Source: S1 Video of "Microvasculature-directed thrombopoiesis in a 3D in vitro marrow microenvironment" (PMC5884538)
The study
The authors build a human marrow-like vascular microenvironment in vitro. Microchannels moulded in type I collagen gel are lined with human umbilical vein endothelial cells (HUVECs) and perfused with medium containing thrombopoietin. Megakaryocytes, differentiated from human CD34+ cells of cord blood or mobilised peripheral blood, are embedded in the surrounding collagen. The authors study how these cells and the vessels interact.

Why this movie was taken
It is live imaging of megakaryocytes in the matrix near a microvessel during culture, to complement counts in fixed samples. The frames are greyscale transmitted light, single panel, with no fluorescent marker visible. No blocking antibody is mentioned. The cell source, culture day and flow condition of this clip are not stated. The printed clock runs from 00:00:00 to 06:55:00 (read as h:min:s), about 5 min per frame over 84 frames. There is no scale bar; vessels in this system are about 100 µm in diameter. White and black arrowheads are added by the authors but not explained.

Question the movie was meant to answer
How do megakaryocytes in the matrix behave over several hours, and does their position relative to the vessel wall change?

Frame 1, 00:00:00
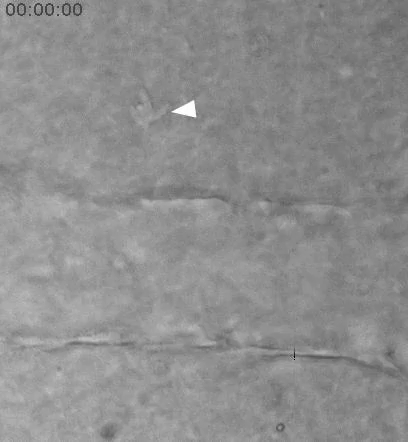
A HUVEC-lined tube runs through type I collagen, and megakaryocytes sit in the gel outside it. The two long refractile edges are the tube's side walls, where the endothelial monolayer is seen edge-on against the matrix. The paler, mottled band between them is the lumen with the endothelial sheet above or below it. Whether medium is flowing during this clip is not stated.

In marrow, megakaryocytes mature under thrombopoietin, and many lie against sinusoids. From there they push proplatelets or larger fragments through the endothelium into the blood, and shear helps release platelets. Whether they migrate to the vessel or mature beside it is debated: in mouse skull marrow they were almost sessile, at about 0.4 µm/min [PMC5527048], although endothelial CXCL12 is one proposed attractant. This culture asks whether a megakaryocyte in plain collagen near an endothelium changes position relative to the wall.

At the start, the cell marked by the white arrowhead, presumably a megakaryocyte, lies in the matrix clear of the wall. If the vessel is about 100 µm wide, the centre of its body is roughly 50–55 µm from the near wall and its nearest edge about 45 µm. The cell is not round: its body carries short arms, one ending near the arrowhead, so it is probably already gripping and probing the collagen fibres. A single frame cannot separate migratory protrusions from early proplatelets. Both walls can be followed across most of the field, with low-contrast stretches that need not be gaps in the endothelium.

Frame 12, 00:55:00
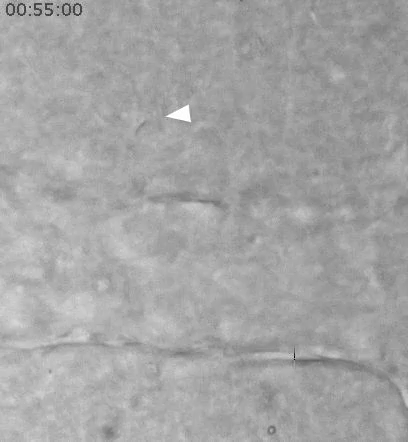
The marked cell has not moved toward the vessel in this first hour. The whole field, including debris in the gel, slides by about 5–6 µm, and the arrowhead largely follows. Allowing for that, the part of the cell nearest the vessel stays about 40–45 µm from the near wall on the same width assumption.

The rounded body and its arm toward the arrowhead fade early, and a short curved edge sharpens on the cell's vessel-facing side from about 35 to 45 min. Loss of the body is unlikely: a second recording of the same field, focused at another depth, still shows it between 00:15 and 00:55, with arms reaching away from the vessel. The fading therefore mostly reflects a small change in depth or focus, and is not evidence of retraction or death. A multi-armed cell holding its place in collagen fits best.

Beside the dark stretch of the near wall, a low pale hump sits on the matrix side from about 00:15. It could be a thick HUVEC or another cell lying against the endothelium. No contact between it and the marked megakaryocyte is visible.

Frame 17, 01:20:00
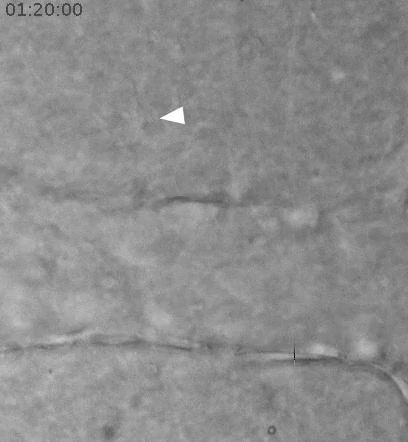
The marked megakaryocyte is still probing in place rather than closing on the vessel. Its short curved edge shrinks to a faint patch by 01:15–01:20, still about 50 µm from the near wall on the same assumed width. The arrowhead shifts only a few micrometres, mostly parallel to the wall. A thin line intermittently extends from the cell away from the vessel; it could be a trailing process, an early proplatelet or an aligned collagen fibre. Its weak contrast leaves retraction and a focus change equally possible.

The endothelium changes more. On the far wall, a lens-shaped bulge into the lumen stands out at 01:00–01:05, then lengthens and flattens by 01:20. A rounded body also appears beside that wall from 01:15. The bulge is probably a HUVEC body re-spreading along its neighbours, as actin and junctions remodel in a living monolayer; the rounded body could be another HUVEC or a cell in the lumen. Neither is evidence of megakaryocyte entry, and no contact with the marked cell is visible.

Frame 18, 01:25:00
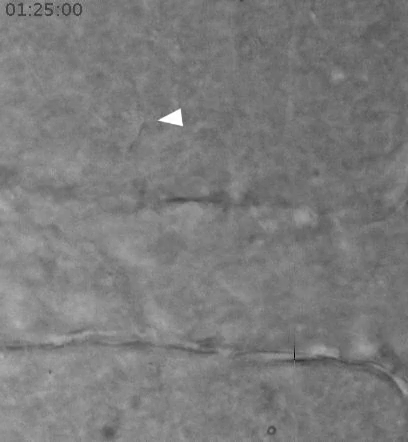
The marked megakaryocyte now shows a front pointed toward the vessel, the first clear sign of polarity toward the endothelium. The faint patch beside the arrowhead is replaced by a thin, slightly bent dark line about 20 µm long, slanting toward the near wall. Its near end lies roughly 30 µm from that wall on the assumed vessel width, while its other end remains nearly 50 µm away, and no contact is visible.

The line is probably one flank of the cell body rather than a free process. A second recording of the same field, focused at another depth, shows a tapering body of roughly 15 by 25 µm here, with two arms reaching away from the vessel and a flank that follows this line. There the front sharpens gradually from about 01:15 to 01:25, so the cell has tapered or reached forward by several micrometres rather than growing 20 µm in 5 min. That would suit slow actin-based pushing along collagen better than a sudden proplatelet. One pointed front cannot establish attraction to the endothelium; persistence or advance would strengthen that reading.

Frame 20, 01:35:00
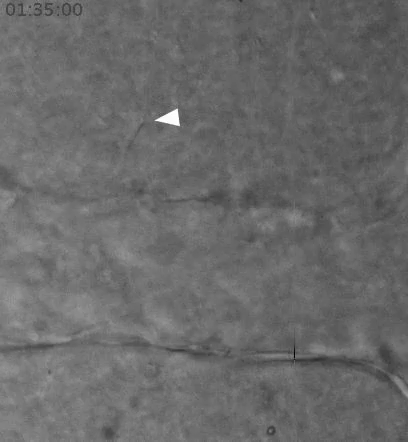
The marked megakaryocyte keeps its tapered front pointed toward the vessel but makes little headway. The dark flank persists for 10 min, darkest at 01:30 and fainter toward its tip by 01:35. It still spans about 20 µm, with the tip roughly 30–35 µm from the near wall on the assumed vessel width. It straightens slightly and its tip swings a couple of micrometres along the vessel, while its other end barely moves.

Persistence makes a one-frame artefact unlikely. A cell holding a polarised shape while its front tests its grip on collagen would look like this. The lack of advance means that attraction to the endothelium gains no support yet, and sustained proplatelet growth is not occurring.

Along the far wall, pale bulges near the bend flatten, probably as HUVECs re-spread. The near wall's dark stretch thins further, but no contact or opening is visible there.

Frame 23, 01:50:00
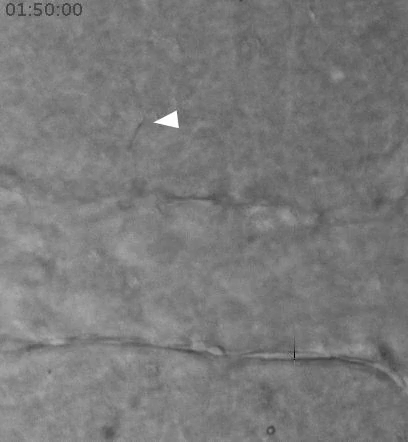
The marked megakaryocyte makes no progress toward the vessel. Its tapered front stays roughly 30 µm from the near wall on the assumed vessel width, its dark flank still spans about 20 µm, and the small shifts are no larger than the drift of the field. Neither sustained proplatelet elongation nor crawling is happening here; a polarised but stalled cell, anchored in collagen, fits better. Attraction to the endothelium remains unsupported.

The far endothelium keeps remodelling. A pale crest on the lumen side flattens by 01:40, while farther along a small refractile swelling emerges at 01:45 and is sharper by 01:50. These are probably HUVECs spreading and rounding locally, though the swelling could be an adherent cell in the lumen. The near wall's dark stretch sharpens again, so its earlier thinning was probably focus or reversible shape change rather than endothelial loss.

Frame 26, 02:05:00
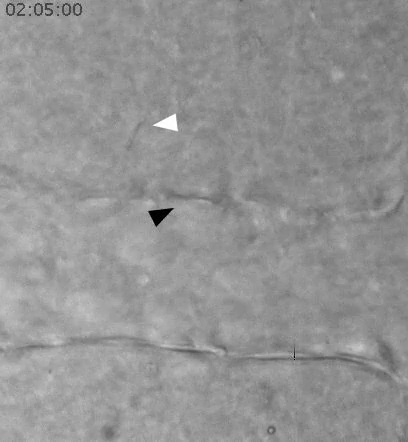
The megakaryocyte in the matrix stays stalled, while activity shifts to the near vessel wall. Its tapered front remains roughly 30–35 µm from the wall on the assumed vessel width, so it has not produced the change there.

At that wall, the end of the dark stretch nearest the marked cell thickens at 01:55, then thins and tilts slightly toward the matrix by 02:05, when the authors' black arrowhead first points to it from the lumen side. I treated this stretch as endothelium seen edge-on; it could instead include a second megakaryocyte, or part of one, flattened against the HUVECs. The low hump on its matrix side in the first hour fits either a thick HUVEC or such a cell. Focus would also change its look, since neighbouring wall segments sharpen. In marrow, megakaryocytes extend processes through sinusoidal endothelium, but nothing clearly crosses into the lumen here.

The swelling on the far wall flattens into a low, hook-ended edge that is still present at 02:05. A HUVEC re-spreading with one free or overlapping margin fits this better than a lumen cell that has left.

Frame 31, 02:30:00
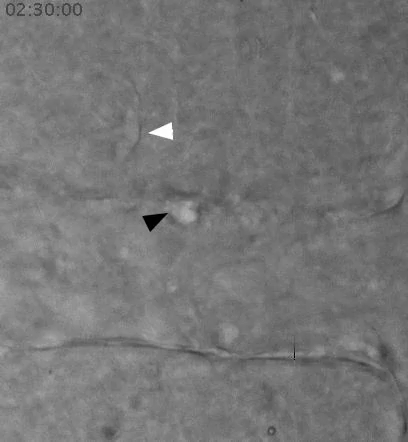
A cell of roughly 15–18 µm, on the assumed vessel width, now protrudes from the near wall into the lumen. Nothing stands out there through 02:15; at 02:20 a refractile, oblique body appears at the black arrowhead, becomes blocky by 02:25 and rounder by 02:30, still against the wall. The dark stretch beside it shortens as it appears, so the body probably came from that stretch. A wall-associated megakaryocyte pushing through the HUVECs fits, but a HUVEC rounding for mitosis or detachment, or a perfused cell sticking, also fits. No passage through the endothelium is resolved. A second rounded body becomes clear at the far wall from 02:15.

The marked megakaryocyte now shows itself as a whole cell. From 02:20 a pale body with an edge on each side fills in beside the dark flank, ending in a point about 25 µm from the wall, and by 02:30 a thin process trails from it about 25 µm farther away from the vessel. The front is slightly closer than at 02:05, so the stalled cell may be starting to lengthen toward the endothelium.

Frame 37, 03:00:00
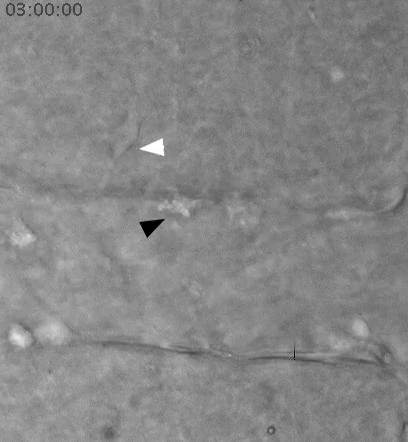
The marked megakaryocyte now sends a leading process almost to the vessel. Its dark, kinked body still ends in a point about 25 µm from the near wall on the assumed vessel width, but from 02:50 a thin pale process continues from that point and by 02:55 stops within about 10 µm of the wall. A second recording of the same field, focused at another depth, shows this process lengthening from about 02:35 to 02:50, at roughly 1 µm/min. The kink in the body shifts about 10 µm toward the vessel while the trailing arm stays behind, so the cell is stretching between a front and a rear. Either an actin-driven protrusion gripping collagen or an early proplatelet could grow at this speed; the body has not yet moved as a whole.

The wall cell at the black arrowhead does not leave the vessel. It turns blocky at 02:35, dims by 02:45, and by 03:00 is a ragged, granular strip about 25 µm long, still on the lumen side. It may be a spreading HUVEC or adherent cell, a blebbing dying cell, or a megakaryocyte becoming lobulated; no proplatelet or opening is resolved.

Other rounded cells come and go. The far-wall body disappears by 02:40, others gather or brighten there from 02:45, and a small round cell appears over the lumen at 02:50, then becomes angular. Carried cells attaching, or HUVECs rounding up, would both do this, so the arrowed body is weaker evidence of megakaryocyte entry.

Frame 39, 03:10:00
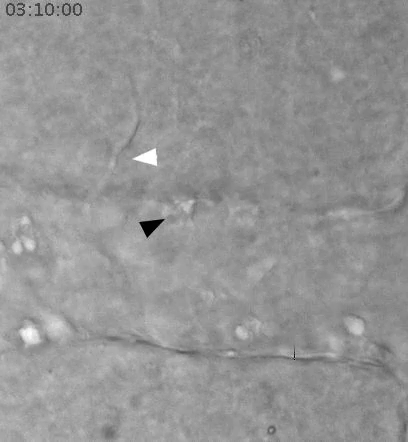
The marked megakaryocyte is now narrowing behind the process it has already sent toward the vessel. Between 03:00 and 03:10 the pale process sharpens and reaches the edge of the near wall, while the blunt end of the body draws into a stalk, its clear outline ending roughly 15 µm from the wall on the assumed vessel width. The line still reaches back about 65 µm into the matrix, so the cell is elongating rather than moving as a whole. Since the process was in place by 02:55, most of this change is body contents streaming or being drawn into it, helped by sharper focus, rather than new growth. This suits a gripped front better than a freely extending proplatelet. Firm contact is not resolved.

The wall cell at the black arrowhead condenses from a granular strip into a smaller angular patch, which argues against steady spreading or entry into the lumen. An angular cell over the lumen breaks up by 03:05 into several round bodies, about 7 µm each, and these separate by 03:10. Apoptotic fragmentation seems likeliest, though a loosening cell cluster or megakaryocyte fragments remain possible.

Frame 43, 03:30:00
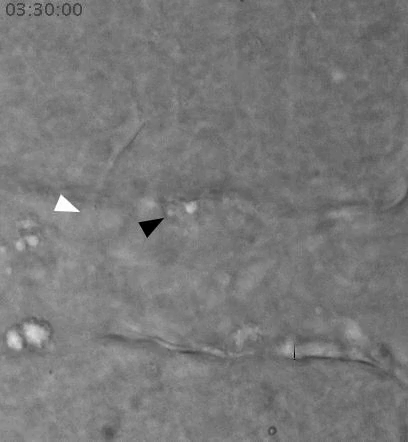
The marked megakaryocyte now appears to have reached the vessel. At 03:15 its pale leading streak runs to the near wall, and the authors move the white arrowhead to that spot on the lumen side. The streak fades there at 03:20, but by 03:30 the cell forms a straighter line about 55 µm long, ending at or within a few micrometres of the endothelium. Its rear part beyond the kink fades at the same time. An anchored front pulling the cell taut, with the rear starting to retract, would look like this, although focus could hide the rear. Contact is likely, but passage through the HUVECs is not resolved.

At the black arrowhead, the angular patch becomes separate rounded bodies, the brightest about 7 µm across. Apoptosis or megakaryocyte fragmentation are both possible. On the far wall, a smooth bulge turns ragged by 03:20, then rounds into a granular, blebbed cell by 03:25, probably a HUVEC losing adhesion or dying. HUVEC turnover could therefore explain the arrowed bodies too.

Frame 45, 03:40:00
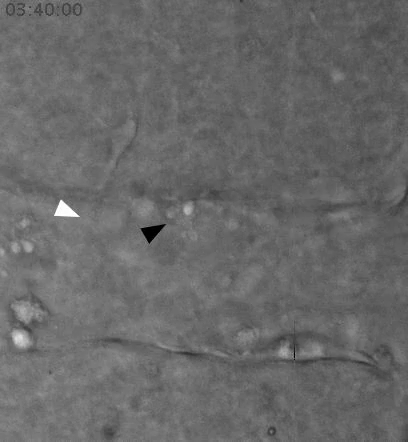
The marked megakaryocyte is now probably drawing its body together behind a front held at the vessel. By 03:40 it reads as a club-shaped cell: a rounded rear about 10 µm wide lies nearly 50 µm into the matrix on the assumed vessel width, and it tapers to a faint tip at or very near the endothelium. Both sides of the body are now visible, strengthening the view that the earlier line was one edge of this cell. The rear has not clearly advanced, so the cell is anchored or stretched rather than translocating, and nothing is seen crossing the HUVECs.

At the black arrowhead the rounded bodies stay put, with fainter ones now visible deeper in the lumen, so they are probably stuck to the wall or lie in weak flow. On the far wall, the blebbed cell swings about 15 µm lumenward around its smooth neighbour, supporting loss of adhesion. Farther along, a HUVEC-like cell arches into a dome roughly 50 µm long, probably contracting or partly lifting.

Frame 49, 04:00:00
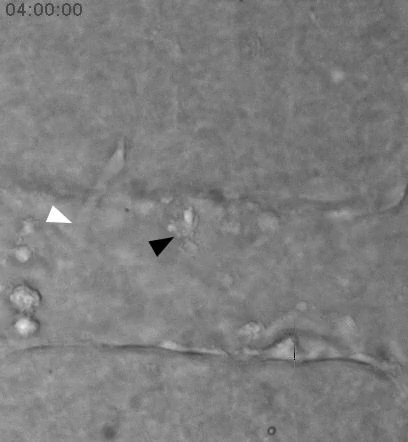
The marked megakaryocyte now moves its whole body toward the vessel, which corrects my view that it was only anchored and stretched. Its rear advances from nearly 50 to about 36 µm from the near wall on the assumed vessel width, almost all of it by 03:55 at roughly 1 µm/min, then slows, while debris in the gel stays put. The rounded rear narrows to a pointed tail behind a wedge-shaped body, as expected if actomyosin pulls the rear forward toward a gripped front.

From 03:50 a pale process continues about 15 µm beyond the wall line, ending near the white arrowhead, and it is still visible, though fainter, at 04:00. A second recording of the same field at another depth also shows it crossing the line. It may be passing between HUVECs into the lumen, but it could also lie beneath the endothelium or over the tube in projection.

At the black arrowhead, the rounded bodies become an irregular granular cluster that starts to leave the wall, its brightest body shifting about 5 µm deeper into the vessel from 03:45. Apoptosis and fragmentation both remain possible. On the far wall, the smooth round cell lifts several micrometres lumenward with its blebbed neighbour, and the HUVEC dome becomes peaked, suggesting continued contraction or loss of adhesion.

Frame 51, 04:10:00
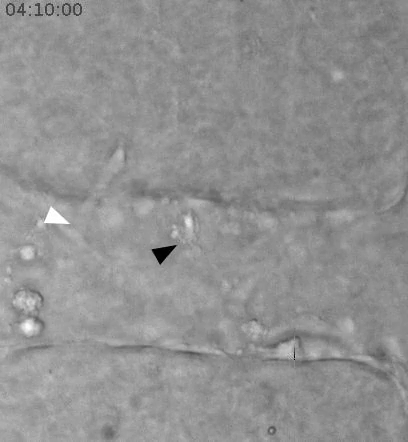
The marked megakaryocyte keeps pulling its rear toward the vessel, but more slowly. Its pointed tail advances about 3 µm in 10 min, to roughly 33 µm from the near wall on the assumed vessel width, against about 1 µm/min earlier. The body narrows and loses contrast while a pale band still runs from it to the wall, consistent with a cell drawing forward behind a gripped front, though focus may add to the fading.

On the lumen side, a faint oblique streak about 30 µm long becomes clearer beside the white arrowhead. It slants differently from the cell's process, so it could be a fold or border in the HUVEC sheet. At another depth of focus the cell's own front does continue about 20 µm past the wall line, so a bend in that front could also join the streak; the link is not resolved here.

The cluster at the black arrowhead drifts deeper into the vessel as a group, about 3 µm in these 10 min, without sustained elongation. So slow a shift means it is tethered or carried by the surface it sits on, not freely flowing. The blebbed pair also remains together, shifting only slightly.

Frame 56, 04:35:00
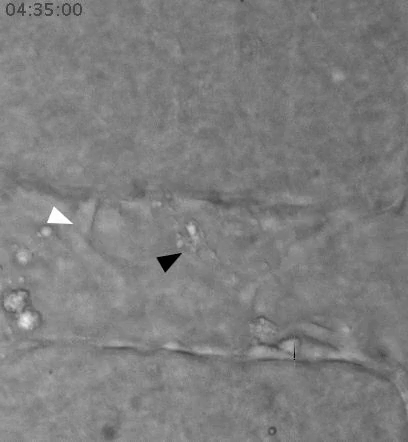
The marked megakaryocyte hauls its rear up to the vessel and across the wall line. After a pause to about 04:15, its tail moves from roughly 32 µm out in the matrix to the near wall by 04:35 on the assumed vessel width, about 1.6 µm/min, its fastest movement so far. As the tail shortens, a dark-edged body about 25 µm long appears on the lumen side and bends into an oblique line running deeper into the vessel, probably its leading process.

Rear contraction pulling the cell through behind a gripped front fits whole-cell migration better than proplatelet extension alone. Whether it has entered the lumen remains unproven: it could be gliding between HUVECs and collagen above or below the tube, and no endothelial opening is resolved. It is not swept away, so it is still attached.

The cluster at the black arrowhead keeps moving inward, to about 25 µm from the near wall line, roughly 0.3 µm/min. From about 04:25 it carries a faint strand, perhaps 15 µm long, pointing deeper into the vessel: a possible proplatelet-like extension, or stretched debris.

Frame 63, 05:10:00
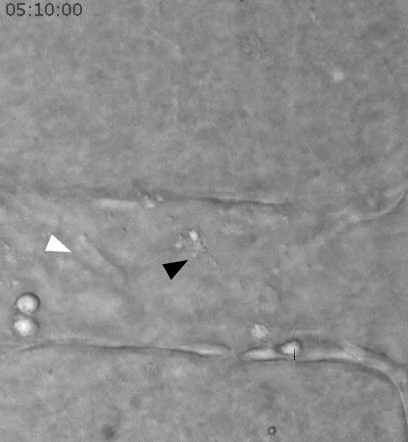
The marked megakaryocyte has let go of the near wall line, and its whole body now lies within the vessel outline. Its rear is still at the wall at 04:40, separates by 04:45, and is about 25 µm inside by 05:00 on the assumed vessel width (nearly 1 µm/min), then slows to end just under 30 µm inside. The bent body straightens and by 05:10 has a blunt rear with both sides visible, as if it relaxed after rear release. This supports migration of the intact cell over proplatelet extension alone. Its slow, oblique path suggests crawling on a surface, either the luminal HUVECs or the collagen side of the tube. No opening is resolved, so intravasation is likely but unproven.

At the black arrowhead, the cluster moves inward until about 04:55 and then holds at roughly 30 µm from the wall line, while its strand persists and sharpens to about 20 µm: a proplatelet-like process or a tether.

The ragged cell of the far-side pair becomes smooth and round, which argues against my suggestion of terminal blebbing. A loosely attached, rounded cell fits better. Nearer the marked cell, the small round fragments left from the cell that broke up earlier lose their refractility by 04:50, as dying remnants would.

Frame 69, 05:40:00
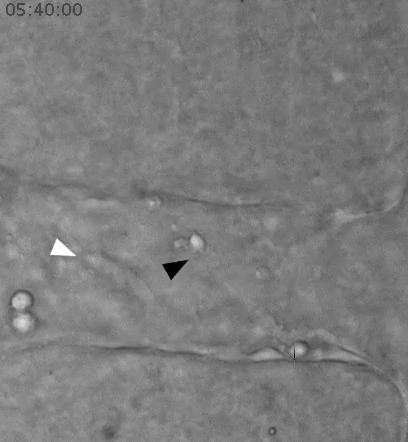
The marked megakaryocyte keeps crawling across the vessel as an intact, elongated cell. Its rear shifts only several micrometres by 05:25, mostly by swinging, then speeds up to total roughly 15 µm by 05:40 on the assumed vessel width, averaging 0.5 µm/min. The body swings to lie more along the vessel. A thin line trails the rear at 05:30–05:35, perhaps a retraction fibre. Slow movement with a shape maintained under tension indicates continued adhesion, not free transport in flow. It does not establish which side of the endothelium the cell is on.

At the black arrowhead, the strand weakens from about 05:25 and is no longer clear at 05:40, while one body rounds up to about 10 µm. Retraction of a process or tether is possible, though focus may contribute.

On the far wall, the peak of the HUVEC-like dome has rounded into a smooth, refractile cell by about 05:20, still seated on the endothelium. A HUVEC losing adhesion or rounding for division would both fit. Close by, a ragged cell hanging just lumenward shrinks, then dissolves into a diffuse granular patch by 05:40, probably breaking up. The rounded pair stays attached.

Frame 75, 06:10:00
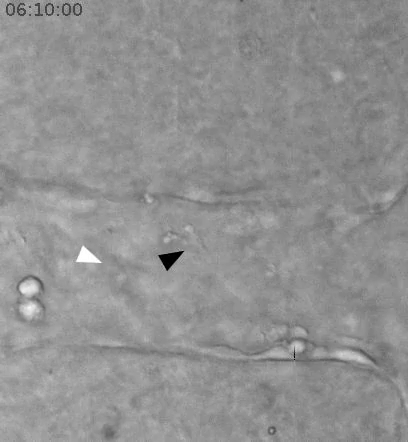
The marked megakaryocyte keeps crawling within the vessel outline, then stalls. Its rear advances about 20–25 µm obliquely, more along the vessel than across it, by 06:00 on the assumed vessel width (roughly 1 µm/min), and stops afterward a little past mid-width. At 05:45–05:50 it is a tapered spindle with a curved, darker edge; it then narrows and by 06:10 is barely distinguishable. Spreading thinly on a surface would explain both the stall and the loss of contrast, though focus may contribute. The slow, steady advance still indicates adhesion, but which side of the endothelium it occupies remains unresolved.

At the black arrowhead, the 10 µm body stays round until 05:55, then abruptly loses refractility and by 06:10 leaves a few bodies of about 5 µm or less, which sit several micrometres back toward the near wall. A short strand is visible beside it again at 05:50–06:05, so that process had faded rather than fully retracted. Apoptotic breakup or megakaryocyte fragmentation both fit; the strand does not lengthen beforehand.

The rounded pair shifts about 10 µm together toward mid-vessel, so its attachment is loose. On the near wall, a pale lens separates two dark edges, probably a HUVEC thickening or overlapping its neighbour.

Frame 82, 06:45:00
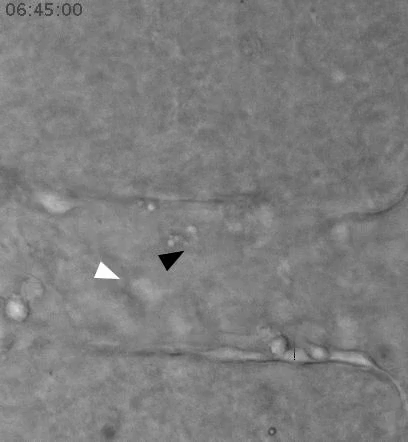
The clearest event is the probable lysis of one cell of the rounded pair. Both remain bright until 06:30. At 06:35 one has lost about half its contrast, and by 06:40 it is a pale, grainy ghost of nearly the same size while its touching partner stays refractile, so focus is unlikely. Sudden loss of membrane integrity, with cytoplasm leaking out, fits better than condensation and fragmentation. This revives my earlier idea of cell death in this pair, though the cell type is unknown.

The marked megakaryocyte remains stalled. The dim oblique trace ahead of the white arrowhead keeps its place to within a micrometre or so, although the authors move the arrowhead about 15 µm along it; that could mean the rear is being drawn up, but no such movement is resolved here. A pale patch beside the trace has brightened since about 06:05, levels off by 06:20 and does not travel, so it may be spread cytoplasm or a HUVEC. The cell is still not swept away, but its side of the endothelium remains unresolved.

On the near wall, a probable HUVEC gathers into a bulge pointing lumenward from about 06:20. A rounded cell slides about 12 µm along the far wall. The remnants at the black arrowhead stay put without extending processes.

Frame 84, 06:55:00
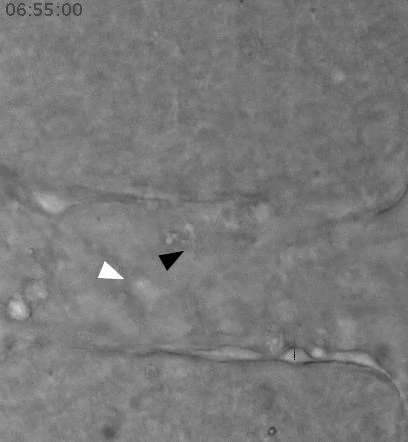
The marked megakaryocyte ends the movie still attached within the vessel outline. Its faint oblique trace does not measurably move and the pale patch beside it shrinks only slightly, so it has not resumed crawling since about 06:00.

A rounded cell on the far wall loses its sharp, refractile outline between 06:45 and 06:50, leaving a granular patch that persists at 06:55. It probably lysed or collapsed, although it could have washed away and left older debris. The ghost in the rounded pair shrinks beside its still-refractile partner, supporting lysis there. The remnants at the black arrowhead fade without sending out processes, while a HUVEC-like bulge on the near wall keeps its shape.

Overall, the marked cell went from roughly 50–55 µm outside the vessel to about mid-width, on the assumed vessel width, by elongating, gripping and hauling its rear forward. This shows whole-cell migration to and across the wall line, probably intravasation. One cell cannot establish endothelial attraction, and luminal entry and platelet release remain unproven.

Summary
In this marrow-like culture, HUVECs line a collagen channel, and megakaryocytes in the surrounding gel can grip fibres, polarise and contract. The marked cell, presumably a megakaryocyte, started with its body roughly 50–55 µm outside the near wall (assuming a 100 µm vessel) and held its place for over two hours, pointing a tapered front at the vessel from 01:25. A leading process reached within about 10 µm of the wall by 02:55 and probably made contact by 03:15–03:30. The rear was then pulled forward in steps, 03:45–03:55 and 04:15–04:35, reaching the wall at about 1.6 µm/min. The cell left the wall line at 04:45, crawled obliquely, still attached, to about mid-width by 06:00, then stalled.

Separately, a cell bulged lumenward from the near wall at 02:20–02:30 and broke into small bodies by 03:30. This cluster moved about 17 µm deeper into the vessel between 03:45 and 04:55, carried a strand on and off (04:25–06:05) and shrank to remnants. HUVECs repeatedly bulged and flattened, while loosely attached rounded cells accumulated from 02:45. One probably lysed at 06:35–06:40, and another, which had rounded up from the far wall, lysed or washed away by 06:50.

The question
The movie answers the question partly. It shows clearly that one marked cell changes position relative to the wall: it is in the matrix at 00:00:00 and 01:50:00, stretched to the wall at 03:30:00, across the wall line at 04:35:00, and well inside the vessel outline from 05:10:00. The intact body moves, so this is more than process extension. A second recording of the same field at another depth (S3 Video) shows the same body spanning the wall line, and the authors describe it as migrating into the lumen. Intravasation is probable, but no endothelial opening is resolved, and the cell could be crawling above or below the tube. Endothelial attraction cannot be judged from one cell without a control, nor can its identity be confirmed without a marker. The black-arrowhead cell does not show proven entry or platelet release.

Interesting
1. The marked cell's front reached the wall before its rear was hauled in, and rear speed peaked at crossing. Adhesion to endothelium or its basement membrane may license contraction. The sequence is fairly secure, its cause speculative. Megakaryocytes in mouse skull marrow barely move, about 0.4 µm/min [PMC5527048], so the loose collagen may permit this. Test with LifeAct and labelled myosin, blebbistatin, and integrin or CXCR4 blockade across many cells and gel densities.

2. The whole cell crossed, and then kept crawling instead of being swept away or obviously making proplatelets. In marrow, whole megakaryocytes are rare in sinusoids, about 1–2% of them [PMC9745136], and loss of β1/β3 integrins, which weakens their matrix cage, increases whole-cell entry [PMC12507435]. A plain collagen gel may lack that anchor, which is a guess. Adhesion is likely, location uncertain. Test with confocal imaging of CD41, laminin and VE-cadherin, varying shear.

3. The arrowed wall cell became bodies of about 7 µm that moved slowly inward and carried a strand that did not keep growing. This could be megakaryocyte fragmentation or HUVEC apoptosis; I cannot choose between them. CD41 with β1-tubulin, annexin V and a caspase reporter would separate these, and collecting the perfusate would show whether functional platelets are released.

